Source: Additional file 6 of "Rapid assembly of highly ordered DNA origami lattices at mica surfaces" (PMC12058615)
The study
The authors use high-speed atomic force microscopy (HS-AFM) in liquid to test how the concentration of DNA origami triangles (Rothemund triangles, folded from M13mp18 scaffold) affects their adsorption and arrangement on a mica surface. There are no cells.

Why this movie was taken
It is the 12 nM condition of a concentration series. Triangles in 1 × TAE with 10 mM CaCl2 and 75 mM NaCl were injected by hand into a buffer-filled liquid cell; time 0 is about 10 s after injection. Single panel, 1 × 1 µm, no fluorescent marker; the false colour presumably shows surface height, brighter being higher (colour scale not stated). Recorded at 1 frame per second for about 10 min, then 0.5 frame per second at higher pixel resolution. Printed clock runs from 0 to 1180 s. Scale bar 200 nm.

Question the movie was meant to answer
At 12 nM, how do surface coverage and the arrangement of the triangles on mica change, if at all, over time?

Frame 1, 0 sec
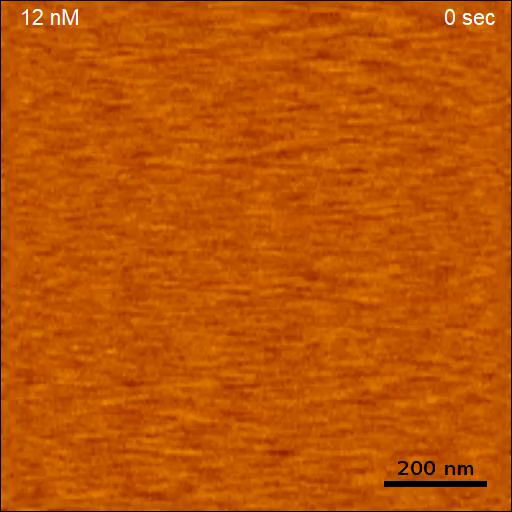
The system is a sheet of mica in buffer, about to collect DNA origami triangles from solution. Each triangle is the M13mp18 scaffold folded by short staple strands into three joined trapezoids around a central opening, with outer edges of roughly 120-130 nm and a thickness of about one duplex, 2 nm. DNA and mica are both negatively charged, so calcium ions must bridge them. Sodium competes for the same surface sites and weakens that grip. In related work with magnesium, this balance lets adsorbed triangles diffuse, rearrange and desorb: too little sodium leaves them too immobile to anneal defects, too much makes them detach [PMC9853508]. The experiment asks whether 12 nM supplies enough triangles to cover the surface, and whether they arrange themselves once there.

About 10 s after injection, no triangle is resolved in this field: the map shows only faint streaks along what is probably the fast-scan direction. That does not show that the mica is bare. Few triangles may have arrived, since hand injection leaves delivery to mixing and diffusion, or they may be moving too fast to trace. The tip may also not yet be following the surface. Companion recordings at 4 and 6 nM already hold many triangles in their first scan, whereas at 8 nM a similarly blank scan is followed within 3 s by a well-populated one, too fast for ordinary arrival.

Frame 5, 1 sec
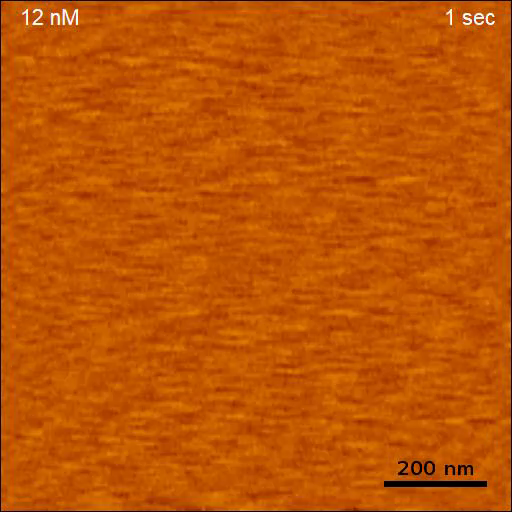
No triangle is traced yet. The faint streaks have rearranged completely within 1 s, with none of the roughly 120 nm outlines or central openings that an adsorbed origami would show, so they are scan-to-scan noise rather than bound DNA.

The blank map is hard to interpret biologically. At 12 nM there are about seven triangles per cubic micrometre. With a diffusion coefficient of a few µm²/s, a rough estimate is that tens could reach each square micrometre within 10 s if the solution were already mixed and every contact stuck. Bound triangles would therefore be expected by now. Either the injected triangles have not yet mixed to this spot, or most early contacts fail because sodium weakens the calcium bridges, or the tip is not yet pressing on the surface well enough to show what is there. One second cannot separate these.

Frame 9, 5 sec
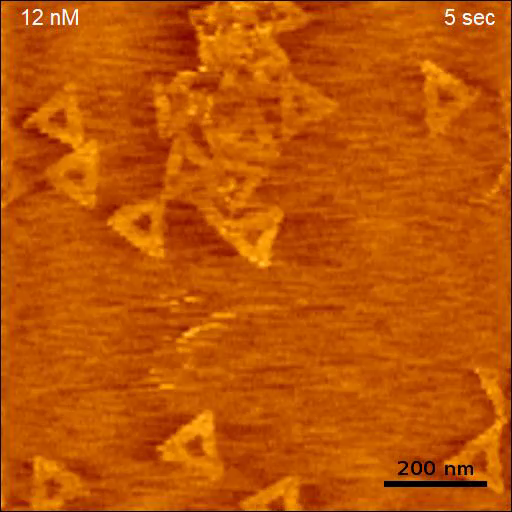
DNA origami triangles are now held on the mica firmly enough to be imaged. By 3 s several lie in the upper half of the field, and by 5 s others are seen in the lower half, their trapezoid sides and central openings faintly resolved. Ten or more show up within about two seconds, including a ready-made crowded patch. That sudden start could be delayed delivery, but the outlines are still very faint, so the tip may only now be following the surface and some triangles may have been there earlier. The start time of adsorption therefore cannot be read from this movie.

The grip varies. The left-hand triangles keep their places between 3 and 5 s, and one incomplete at 3 s now shows its full outline. A triangle near the right edge at 3 s has left its place, by sliding or detaching. Broken arcs on the open mica are probably a triangle moving during the scan, or one loosely held.

The crowded, irregular patch has high spots and overlapping outlines. It may be an aggregate that landed whole, or include misfolded origami; earlier lattice work used triangles without blunt ends that could stack [PMC9853508], so what holds it is unclear. Elsewhere the triangles are sparse and show no lattice.

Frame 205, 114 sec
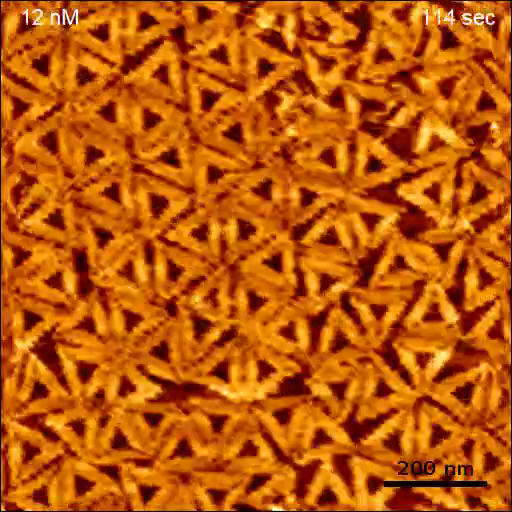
DNA origami triangles have gone from scattered arrivals to a nearly complete monolayer in under two minutes, so 12 nM supplies enough to crowd this surface. Between 20 and 112 s the resolved triangular openings rise about fivefold, from roughly 20 to over 100, and bare mica lasts longest toward the upper right, where broken, streaky outlines suggest loosely held or moving triangles.

The bound triangles are mobile from the start. Between 5 and 20 s isolated ones turn almost in place: a triangle near the bottom points up, down and up again in scans a few seconds apart, which fits a weak, reversible calcium grip.

Order appears before the surface is full. By about 60 s, triangles in the centre pair side to side in opposite orientations and meet tip to tip, and by 96 s this motif spans much of the left and centre. Over the whole field, though, only about two-thirds share the sideways orientation, little above the half expected by chance.

At 114 s the left retains this packing, while the right and bottom hold misaligned triangles, gaps and raised edges, probably from overlap. Late arrivals may be jamming in before neighbours can adjust. The early patch breaks up slowly: distinct triangles leave it from about 30 s, but distorted, incomplete outlines remain near its site beyond 75 s, so it probably included damaged or tangled origami.

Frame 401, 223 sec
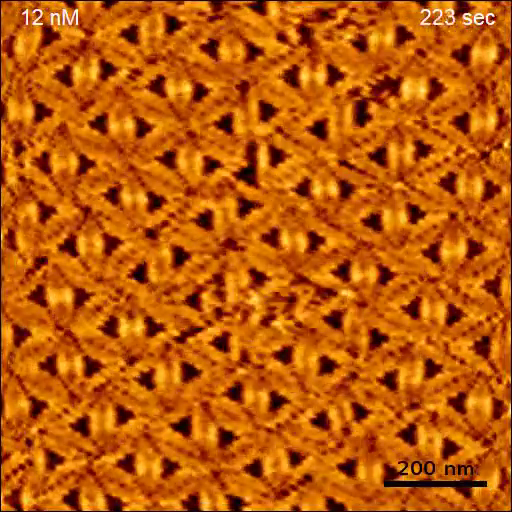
The triangles have annealed from a jammed monolayer into one dense lattice spanning nearly the whole field. This weakens my suggestion that late arrivals would stay locked in. At 132 s the bottom rows still point up and down, at odds with the sideways-pointing packing above, and about two-thirds of triangles share the sideways orientation. By 146 s this is 80%, by 154 s about 90%, and by 180 s about 95%.

Such fast correction requires triangles to rotate, slide or be replaced, probably because the calcium bridges break and re-form. Triangle-sized gaps open and close along the way: toward the upper left at 146-151 s, right of centre at 156 s, on the left at 164 s. In related triangle lattices, intact triangles replace damaged ones, and line defects heal by concerted rearrangement of many neighbours [PMC9853508]. Crowding probably drives the alignment, since opposed triangles pack most tightly. It need not choose the direction: companion recordings at 4-10 nM end in the same orientation relative to the scan.

Once formed, the lattice does not come to rest. Another triangle-sized gap on the right, open from about 209 s, is filled by 223 s. Some pairs sit flush, others are offset along their shared side. A small central flaw becomes a blurred patch by 188 s and persists, probably from mobile, overlapping or damaged origami. The bright shared sides may be higher, though their alignment across the probable fast-scan direction could exaggerate this.

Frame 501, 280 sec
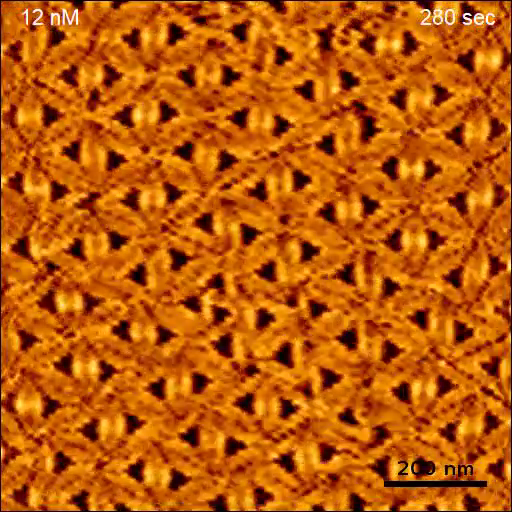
The lattice stays full and keeps its orientation, but it is dynamic: its triangles repair old flaws while new ones open and close. The blurred central patch lasts to about 242 s. By 252 s separate triangles are emerging there, and by 280 s distinct openings fill the site, though some remain closely spaced and poorly paired. This favours mobile or overlapping triangles over permanently damaged origami as the cause of the patch.

Toward the upper right, a whole triangle is lost between scans. At 242 s a pair sits beside a ragged dark flaw; at 244 s a clean triangular gap exposes the mica, bordered by a single bright side, and by 249 s a flush pair is back. Next to it, an irregular, elongated opening persists to 280 s, probably a damaged or displaced triangle that is not exchanged as fast. Near the right edge another partner is missing from about 269 to 278 s and is present again by 280 s. Both triangles may have been replaced from solution or re-settled; the frames cannot distinguish these.

A raised, irregular patch also comes and goes near the lower right, where packing is still uneven at 280 s.

Several central pairs that were flush are now offset, so triangles probably slip along their shared sides even when crowded, consistent with reversible calcium bridging.

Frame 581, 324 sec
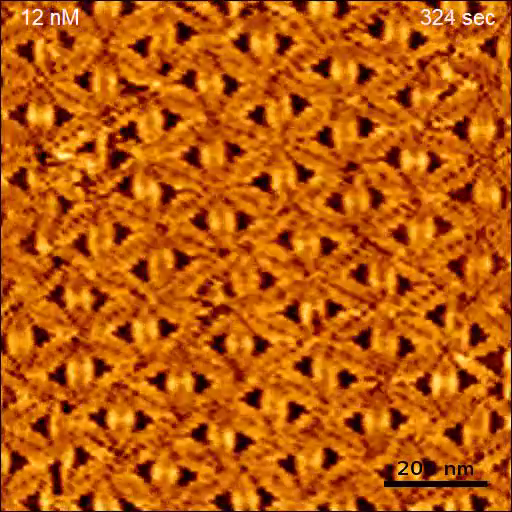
The lattice keeps repairing itself triangle by triangle without losing its shared orientation or coverage, so the full layer remains exchangeable or mobile rather than frozen. One slow repair is just below and right of centre. Around 295 s, the packing there breaks into irregular dark gaps with a raised spot. At 302 and 309 s, one triangle has a raised edge beside a dark gap, as if it partly overlaps a neighbour and leaves mica exposed. By 317 s the site holds well-matched opposed pairs, which persist at 324 s. Probably the triangle settled flat or was lost and replaced; the frames cannot say which, and the scanning tip may help loosen it.

Whole triangles are also lost. A triangular gap beside one bright side is open near the top from about 299 to 306 s and is filled by 309 s; a similar one above and right of centre is seen only around 297 s. The long-lived elongated opening toward the upper right is replaced by an ordinary pair by 324 s, so even a slow flaw can be exchanged.

The older central flaw shrinks, but one position still lacks a clear opening at 324 s. Meanwhile, a raised, distorted patch at upper left, a gap at the right edge and a narrow slit at lower left appear around 316 s. Defects turn over locally, with no sign of the lattice as a whole breaking up.

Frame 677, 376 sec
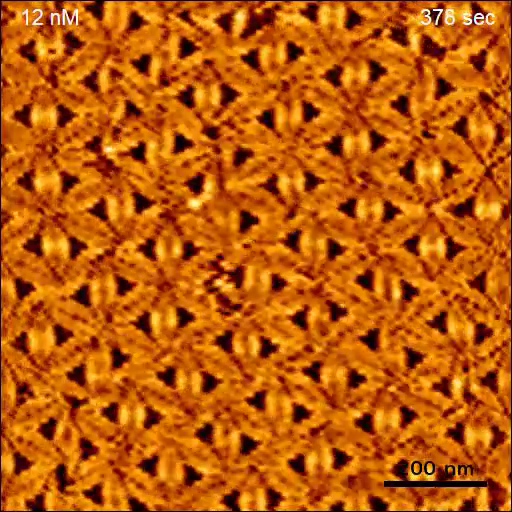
The full triangle lattice keeps its shared orientation, but one weak spot near the centre repeatedly disturbs its neighbours. The older flaw there still lacked a clear opening at 334 s, when the pair above and to its left sat flush. By 342 s that pair had lost its match, leaving crowded, misregistered openings and a raised spot. The disorder lasted through 361 s, and by 369 s a well-matched pair had returned while a ragged, raised patch remained beside it. At 376 s the triangles above are also badly offset, one with a raised edge. A mobile, overlapping or missing triangle probably gives its neighbours room to slip, so the flaw is displaced as much as healed; the tip may contribute.

Intact sites can turn over much faster. Above and right of centre, a wide gap with raised material beside it is seen at 349 s but not at 348 or 351 s, so the triangles there were lost or lifted and the site was filled again within about 3 s. The upper-left patch opens into a triangle-sized gap at 332 s, narrows to a slit at 334 s and largely recovers by 351 s, though a small flaw is back at 376 s. A narrow slit at lower left persists throughout, so not every mismatch finds a rapid route to repair.

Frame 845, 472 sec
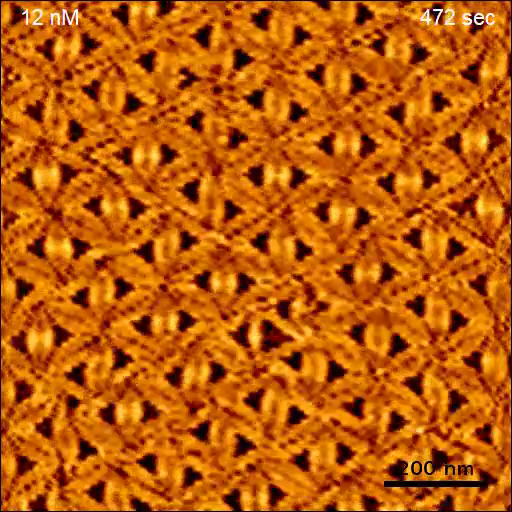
The full lattice goes on losing and regaining single triangles. Triangle-shaped gaps larger than a central opening expose what is probably mica: two toward the right at about 415-427 s, both filled by 436 s, and another right of centre at 453-458 s. That last gap borders only one bright shared side where an intact pair shows two, so one partner is probably missing. By 463 s a pair occupies the site. Refilling within about 10 s without an obvious new hole next door favours replacement from solution over neighbours sliding in, though a loosely held triangle that re-settled would look similar.

The central flaw, ragged at 395 s and still raised at 442 s, has a flush pair by 472 s, but misaligned triangles and a widened dark opening now lie just below and right of it. Most pairs along the left keep their places, and the lower-left slit is no longer evident, so even slow mismatches can resolve. Coverage and orientation look steady: losses and repairs roughly balance.

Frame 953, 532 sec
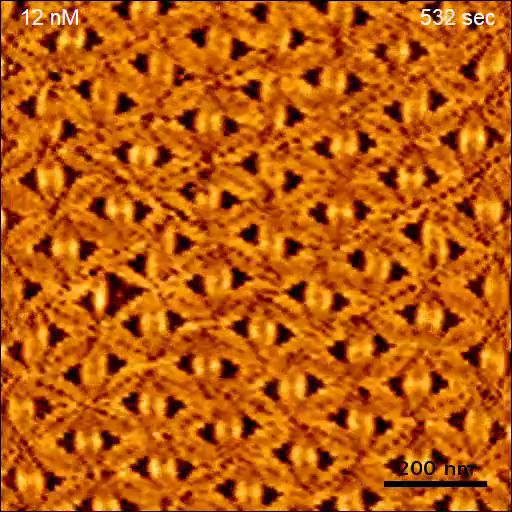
The full lattice is still swapping single triangles, but it also regroups over several neighbours at once. The central flaw is ragged and raised through 482 s and holds a pair with a gap between its partners until about 507 s. At 506-509 s a second fault opens below and to the right of it: a partner goes missing and the triangles around show torn, misregistered outlines. By 512 s both sites hold matched pairs, and several pairs around them have changed the sense of their offset, an arrangement that largely persists to 532 s. Probably the brief loss gave its neighbours room, and they slid along their shared sides, which reversible calcium bridges permit, into a packing that also closed the old flaw.

Refilling times differ between sites. Gaps at lower left (512-514 s) and lower right (528 s) close within a few seconds, whereas one near the left edge stays open from about 483 to 509 s before a pair returns. Its varying raised border suggests failed or incomplete fillings. At 532 s a new triangle-shaped gap left of centre borders only one bright side, so a partner is probably missing. A raised patch at the bottom also clears by 522 s. With coverage and orientation steady, loss and refilling still roughly balance.

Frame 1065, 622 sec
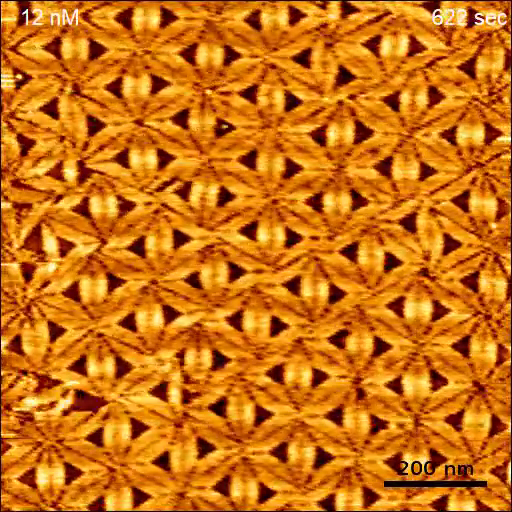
The full layer is becoming better matched in its centre while loosening locally near its left side. The missing-partner gap left of centre at 532 s is filled by 536 s; another, at lower left, is open at 547-551 s and closed by 556 s. The central column of offset pairs stays mismatched through 578 s, then comes into register pair by pair between about 586 and 592 s, and remains mostly flush at 622 s. Triangles probably slid one after another along their shared sides into tighter register. The sharper seams between trapezoids and at the meeting tips reflect the finer sampling, not a structural change.

Faults also become larger. From about 586 s, raised, streaked material beside exposed mica lies near the lower left, probably triangles lifted, folded or moving during the scan. At 598 s, a gap with bent, raised edges opens below and left of centre; at 608 s a missing triangle above centre has a raised strip beside it; both are filled soon after. By 622 s the raised material still lines the left edge, and a pair below and left of centre lacks one opening. Denser scanning may add tip disturbance, since these faults follow the change in sampling. Elsewhere, orientation and near-full coverage hold.

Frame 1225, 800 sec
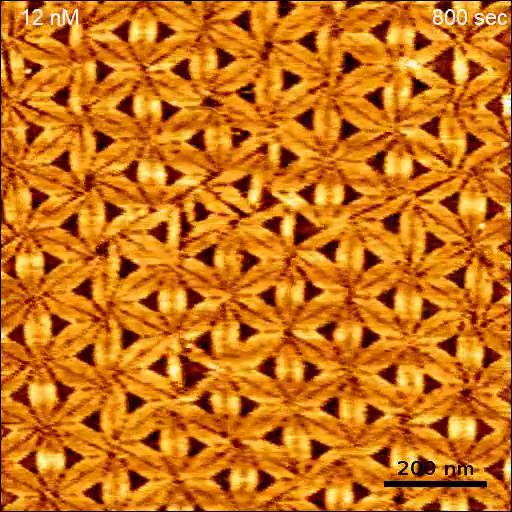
The full layer repairs the left-side damage, while missing-partner gaps keep opening elsewhere. By 652 s paired triangles fill the exposed mica near the lower left, so that damage was reversible and denser scanning has not caused steadily accumulating wear. Single gaps then come and go: at upper right at 636 s, near the left edge at 680-686 s, at lower right between about 686 and 714 s, and right of centre around 726-730 s. At 740 s the layer is nearly intact again.

Further losses follow, on the left at 754 s, above centre at 770 s, and on the left again at 786 s. By 800 s, enlarged gaps near the centre, at upper right and at lower left each border a single bright side, probably marking missing partners, while triangles between the centre and left are misregistered. Several losses close together may give neighbours room to slip out of line.

Slip also becomes more collective: many pairs in a left-hand column are now offset in the same sense, a shift already visible in part by 680 s. Contacts along the column probably make neighbours slide together, while reversible calcium bridges let them move. The shared orientation and near-full coverage survive, so better matching at 622 s was not a final, locked state.

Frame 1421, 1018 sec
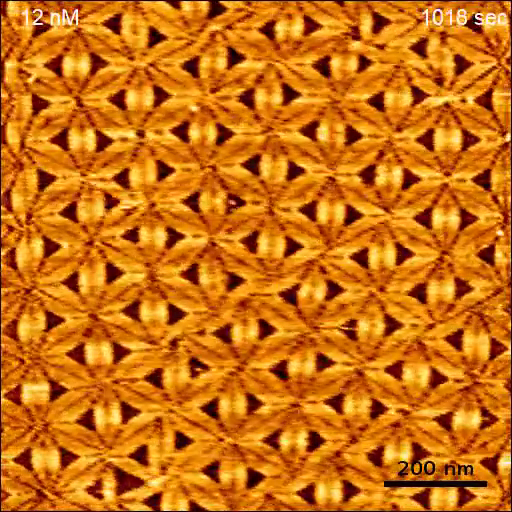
The full layer anneals into its most uniform packing so far, undoing the collective slip seen at 800 s. The missing-partner sites of 800 s are occupied by 838 s, but triangles above centre stay misregistered, with raised or blurred edges, to about 902 s. By 912 s most of that region holds well-matched opposed pairs, and the left-hand column has largely lost its shared offset. Because neighbours come into register together, they probably slide cooperatively toward the tightest fit, with replacement of faulty triangles freeing the last mismatches.

Exchange continues in the ordered lattice, and one loss can be linked to the next. At 948 s a triangle-sized gap left of centre leaves one bright side, with raised material over the neighbouring pair in the same row. By 952 s the gap is filled, but that neighbouring pair has lost its equivalent partner, and this second gap stays open until about 962 s. Pairs around it slip out of line while it is open. By 966 s both pairs are complete and the neighbours largely back in register. A displaced triangle may have passed the vacancy along the row, or a newcomer may have filled one site as its neighbour left; the frames cannot tell. Either way the disturbance heals within about 20 s.

At 1018 s an enlarged opening near the lower left, an offset pair beside it and uneven packing at upper right remain.

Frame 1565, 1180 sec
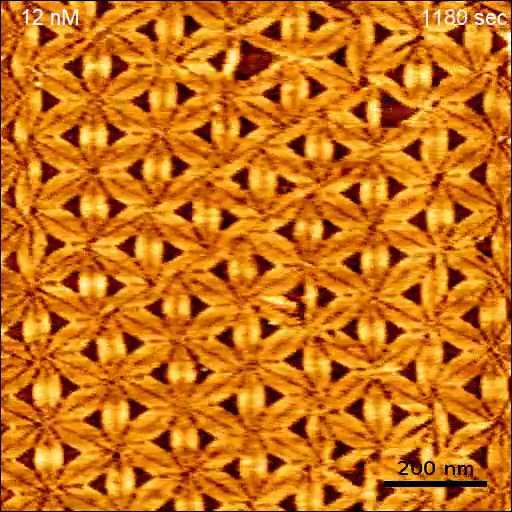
The full layer ends as a dynamic steady state: coverage and shared orientation hold while order fluctuates locally, so the uniform packing near 1018 s was another transient. A missing-partner gap below and right of centre at 1046 s is filled by 1056 s with little disturbance around it. From about 1086 s several triangles at upper right are misregistered around small gaps, a disorder that moves toward the centre by 1110 s and lasts to 1126 s; most form opposed pairs again by 1154 s. Each loss probably frees neighbours to slide, and recovery needs both refilling and re-registration.

Disorder moves elsewhere: raised, broken outlines appear at the bottom by 1154 s, single gaps open at 1160-1166 s left of centre and on the right and are filled by 1174 s, and lower-right pairs remain offset at 1180 s. Two new gaps near the top, absent at 1176 s, each border a single bright side. One ends abruptly along a probable scan line, so a triangle may have arrived or left during that scan.

At 12 nM, then, triangles fill and order the mica within about three minutes, then keep exchanging and slipping at a rate that shows no clear decline, probably because calcium bridges stay reversible. The tip's contribution remains unresolved.

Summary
DNA origami triangles stick to mica because calcium bridges two negatively charged surfaces; sodium competes and probably keeps that grip reversible. No triangle is resolved at 0-1 s and many are by 3 s, but the first scans are too faint to prove that the mica was bare. Bound triangles turn in place from the start. Arrivals build a nearly complete but partly disordered monolayer by 114 s. Pairing in opposite orientations appears by about 60 s, before the surface is full. Between about 132 and 180 s the share of triangles in the common sideways orientation rises from about two-thirds to 95%, and bare mica almost disappears.

The full lattice then keeps its orientation but does not freeze. To 1180 s, triangles slip along their shared sides, overlap or distort locally, and leave triangle-sized gaps. Most gaps refill within about 10 s, the slowest clear case in about 25 s; roughly one scan in three has at least one open, with no clear trend over time. Left-side damage at 622 s is repaired by 652 s, a collective offset at 800 s largely relaxes by 912 s, and new gaps are open at 1180 s. Losses and repairs roughly balance, probably because bridges break and re-form, although the tip may contribute.

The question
At 12 nM, coverage rises to nearly complete in about two minutes and then stays high. Arrangement changes from scattered triangles (5 s), through a crowded, mixed layer (114 s), to one shared lattice (by 180 s). Afterward, local register fluctuates without lasting disorder: compare 376, 622, 1018 and 1180 s. The movie answers clearly for this field that coverage saturates and order develops. It answers only partly how: it cannot distinguish replacement from re-settling, or spontaneous motion from tip-driven motion. Companion recordings at 4, 6, 8 and 10 nM reach a similar lattice; at 4 nM wide bare areas remain at 268 s and filling takes until about 560 s. Concentration therefore probably acts mainly on how soon the layer closes, though one field each cannot show this securely.

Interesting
1. Missing-partner gaps refill in a full layer (453-463 s; 1046-1056 s). This suggests exchange with solution; moderately confident. At 948-966 s one gap closes as the next pair in the row opens, so some vacancies may instead be passed along. Add height-marked triangles after the layer forms, or wash with origami-free buffer: refilling should become rarer if solution supplies it.

2. Neighbours slip and recover together (506-512 s; 586-592 s; 800-912 s). Side contacts may transmit strain, so repair could be cooperative; concerted rearrangement is known for line defects in such lattices [PMC9853508]. I am fairly sure of the shared offsets, less of the cause. Track every triangle's position, vary calcium and sodium, and modify the edges to weaken side contacts.

3. The field settles into one orientation, with bright shared sides across the probable fast-scan direction, and so do all four companion recordings, to within about 6 degrees. Unscanned lattices on mica are polycrystalline [PMC8252642], so five matching fields are unlikely by chance. Scanning probably biases the orientation, though mica mounted the same way each time could too; moderately confident that something fixed in the setup selects it. Rotate the scan direction, rotate the mica separately, and compare unscanned areas. The same comparison would show whether scanning promotes repair or creates defects.

